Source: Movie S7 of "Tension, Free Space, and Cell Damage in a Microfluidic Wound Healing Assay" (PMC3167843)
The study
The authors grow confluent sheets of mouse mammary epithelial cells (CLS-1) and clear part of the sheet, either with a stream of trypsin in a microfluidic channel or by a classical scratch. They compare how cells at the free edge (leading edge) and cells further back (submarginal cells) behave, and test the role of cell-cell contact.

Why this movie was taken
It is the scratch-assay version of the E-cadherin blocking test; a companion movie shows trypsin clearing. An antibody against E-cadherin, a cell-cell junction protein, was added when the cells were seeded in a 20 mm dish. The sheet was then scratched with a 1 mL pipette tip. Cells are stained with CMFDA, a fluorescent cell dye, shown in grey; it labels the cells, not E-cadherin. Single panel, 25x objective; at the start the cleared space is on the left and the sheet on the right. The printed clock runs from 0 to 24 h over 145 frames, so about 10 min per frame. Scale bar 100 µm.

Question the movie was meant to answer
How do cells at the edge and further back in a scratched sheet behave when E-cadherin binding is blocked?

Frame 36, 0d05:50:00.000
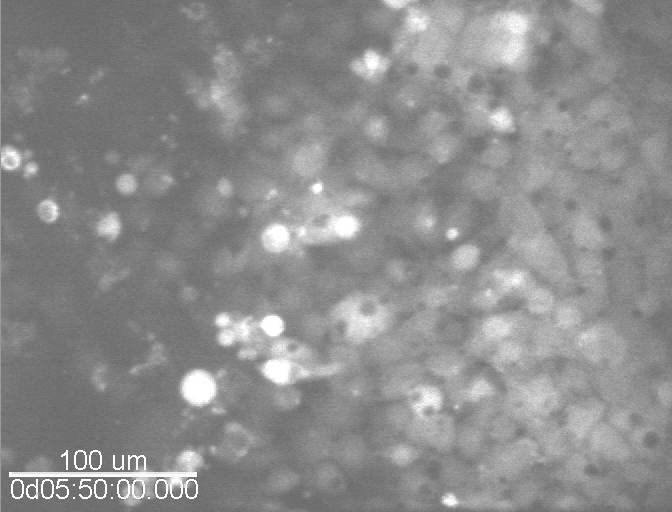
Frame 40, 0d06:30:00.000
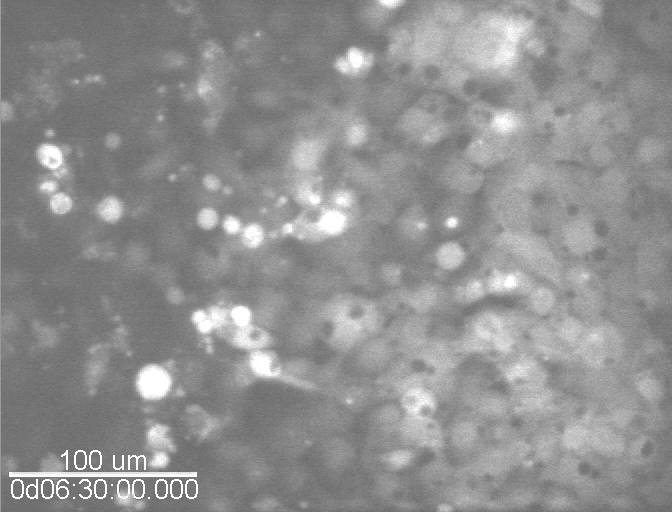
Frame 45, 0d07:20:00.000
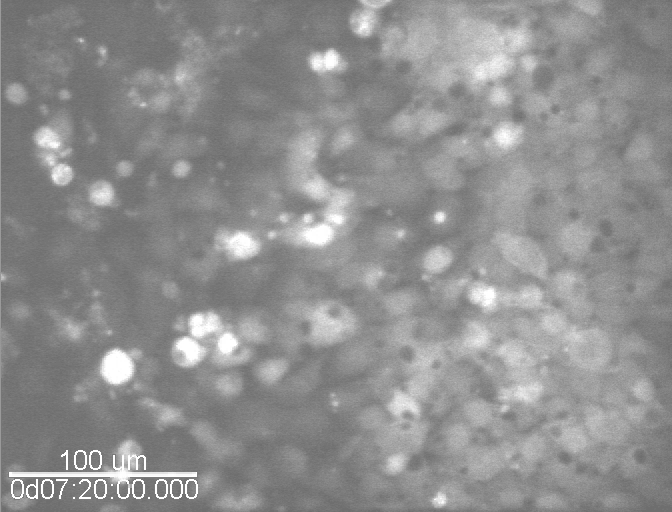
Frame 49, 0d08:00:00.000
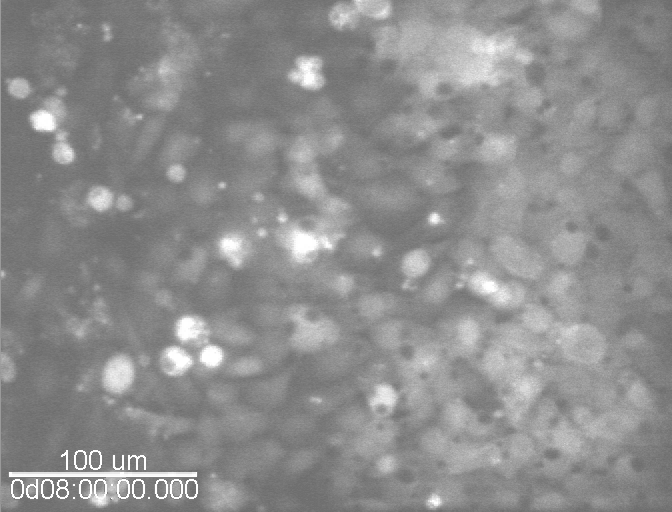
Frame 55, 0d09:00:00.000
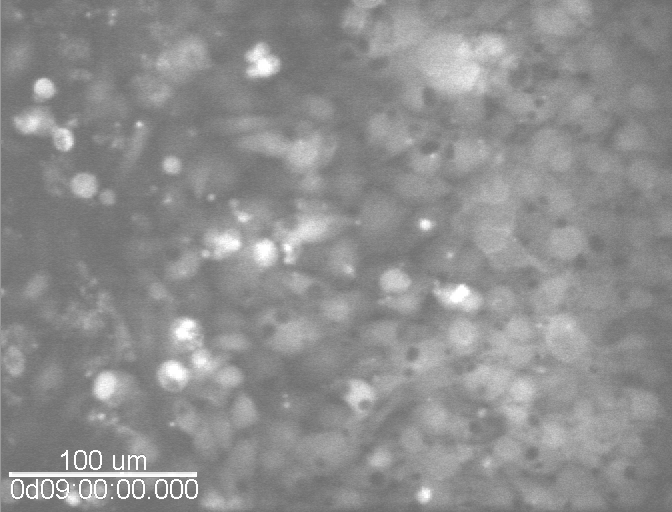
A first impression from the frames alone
Slowing spreads backward from the meeting line, reversing the speed gradient. Seen: edge cells were fastest at first. After the margins met (5:20-7:00), cells next to the contact zone slowed by 8:00-9:00. Those about 100 µm back still moved at roughly 10 µm/h, and the deep rows slowed only by about 12:30. Known: contact inhibition of locomotion or crowding can stop cells. Inference: a stop signal passes from row to row over hours, mirroring the earlier recruitment of followers. It does so in a sheet whose cadherin junctions should be weakened, so crowding or pressure could carry it instead of junctional pulling.

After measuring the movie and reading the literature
Cells at the closing line stop first
In one film of a scratched cell sheet, cells near the line where the two edges met stopped hours before cells deep in the sheet, so followers briefly moved faster than former leaders; but every row had moved for about the same length of time, so the film cannot show that the meeting itself sent a stop signal backward.

Limits first. No never-closing wound is available, so the movie cannot show that meeting of the margins causes the stop. A test of the main rival went against a unique role for contact: rows that start late also stop late, and each moves for 5.3-7.2 h (12 of 15 rows). There is no readout of the E-cadherin block.

What is seen is solid in this one movie. Edge cells first lead at 13 µm/h while deep rows move at 2. The opposing margin enters after about 5 h and, in one clear band, meets the sheet near 43 µm at about 7 h. By 8 h the gradient has flipped: 2.4 µm/h at 60-110 µm, 9.4 about 100 µm behind. At 10 h the rows beyond 210 µm are the fastest, at 6-7 µm/h; by 12 h every zone is below 3. Stage drift is excluded because tissue at the left is still while deep tissue moves.

Following the tissue in six non-overlapping bands, front rows stop before deep rows in 6 of 6, and arrest time rises with depth in 6 of 6. Averaged over bands, half-speed comes at 7.7-8 h in front and 11.3-11.8 h beyond 220 µm. A strict front-middle-deep order holds in only 2 of 6 bands, and deep rows stop almost together. So 'front before deep' is supported; 'a signal passes from row to row' is not shown. Crowding has thin support: 1 of 5 tracked intervals shortens clearly.

The untreated scratch S5 ends in a similar state: the wound side has stopped and rows behind move at 5-6 µm/h. The trend has the same sign in 6 of 6 bands but is weak in some, its contact line is not in clear view, and its deepest zone was always slow. This hints that antibody is not required. S4 and S6 gave no usable test.

I put loss of drive at contact at about 0.5 and a fixed-duration pulse at about 0.35.

The source paper plots time-averaged speed by initial depth (Fig 6), which hides the flip, and the text read does not report it. In kind it is known: in DA3 wounds with HGF/SF, distant cells come to outpace front cells, which halt first after closure (PMC3435317). Inward-moving velocity reversal is known in colliding tissues (PMC9276766). What remains new is modest: arrest times by depth in a different, antibody-treated mammary sheet, with a partial untreated counterpart.

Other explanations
1. Motility pulse of roughly fixed duration that starts late in deep rows and so ends late, without any signal from contact. For: duration 5.3-7.2 h in 12 of 15 rows with onset 2.0-6.0 h. Against: the first row group was already moving in the first hour and so lasted nearer 8 h, and many tracks bend soon after the meeting. About 0.35; the data do not separate it from the best explanation.

2. Simultaneous medium, temperature or phototoxic arrest. Against: front and deep differ by 1.6-4.5 h between band medians in 6 of 6 bands. For: deepest rows fall together over about frames 65-71. About 0.1 for the whole effect, about 0.35 as a contribution to the deep stop.

3. Drift, focus, or tracking of floating debris. Against: still tissue beside moving tissue, steady match correlation, same bends in raw kymographs. About 0.03.

4. Oscillating backward velocity waves. Against: no recovery by 18 h. About 0.02.

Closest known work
PMC3435317 (Zaritsky 2012; opened), the nearest: scratch wounds in DA3 cells. With HGF/SF, distant cells accelerate layer by layer, then move faster towards the wound than front cells during front matching; after closure 'front cells halt, while distant cells gradually decelerate'. Untreated cells all decelerate regardless of position. Same: late recruitment, reversed gradient, front-first halt. Different: CLS-1 cells with E-cadherin antibody, no added HGF/SF. Left as new: arrest times by depth in this setting, and a partial counterpart in an untreated scratch.

PMC4109844 (Zaritsky 2014; opened): backward waves of acceleration and stretching; most analyses end at first contact.

PMC9276766 (Heinrich 2022; opened): colliding tissues with velocity kymographs and density-driven boundary motion; MCF10A cells reverse from the boundary inward after meeting MCF7. Reversal, not halt.

PMC5990758 (Tlili 2018; abstract only): backward velocity waves in freely migrating sheets.

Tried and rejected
First PIV runs returned no output and were replaced. Phase correlation failed in the empty left third. Fixed-coordinate last-time arrest gave a wide slope, so tissue-following rows were used. A single space-time mode holds 87% of power and a second 9%, not decisive. General compression behind the front: rejected, 1 of 5 intervals clearly shortened. Strict row-by-row order: rejected as a general statement, 2 of 6 bands. Unique dependence on contact: not upheld, near-constant duration. Local meeting time against arrest time: unusable. S4 and S6: no usable test.

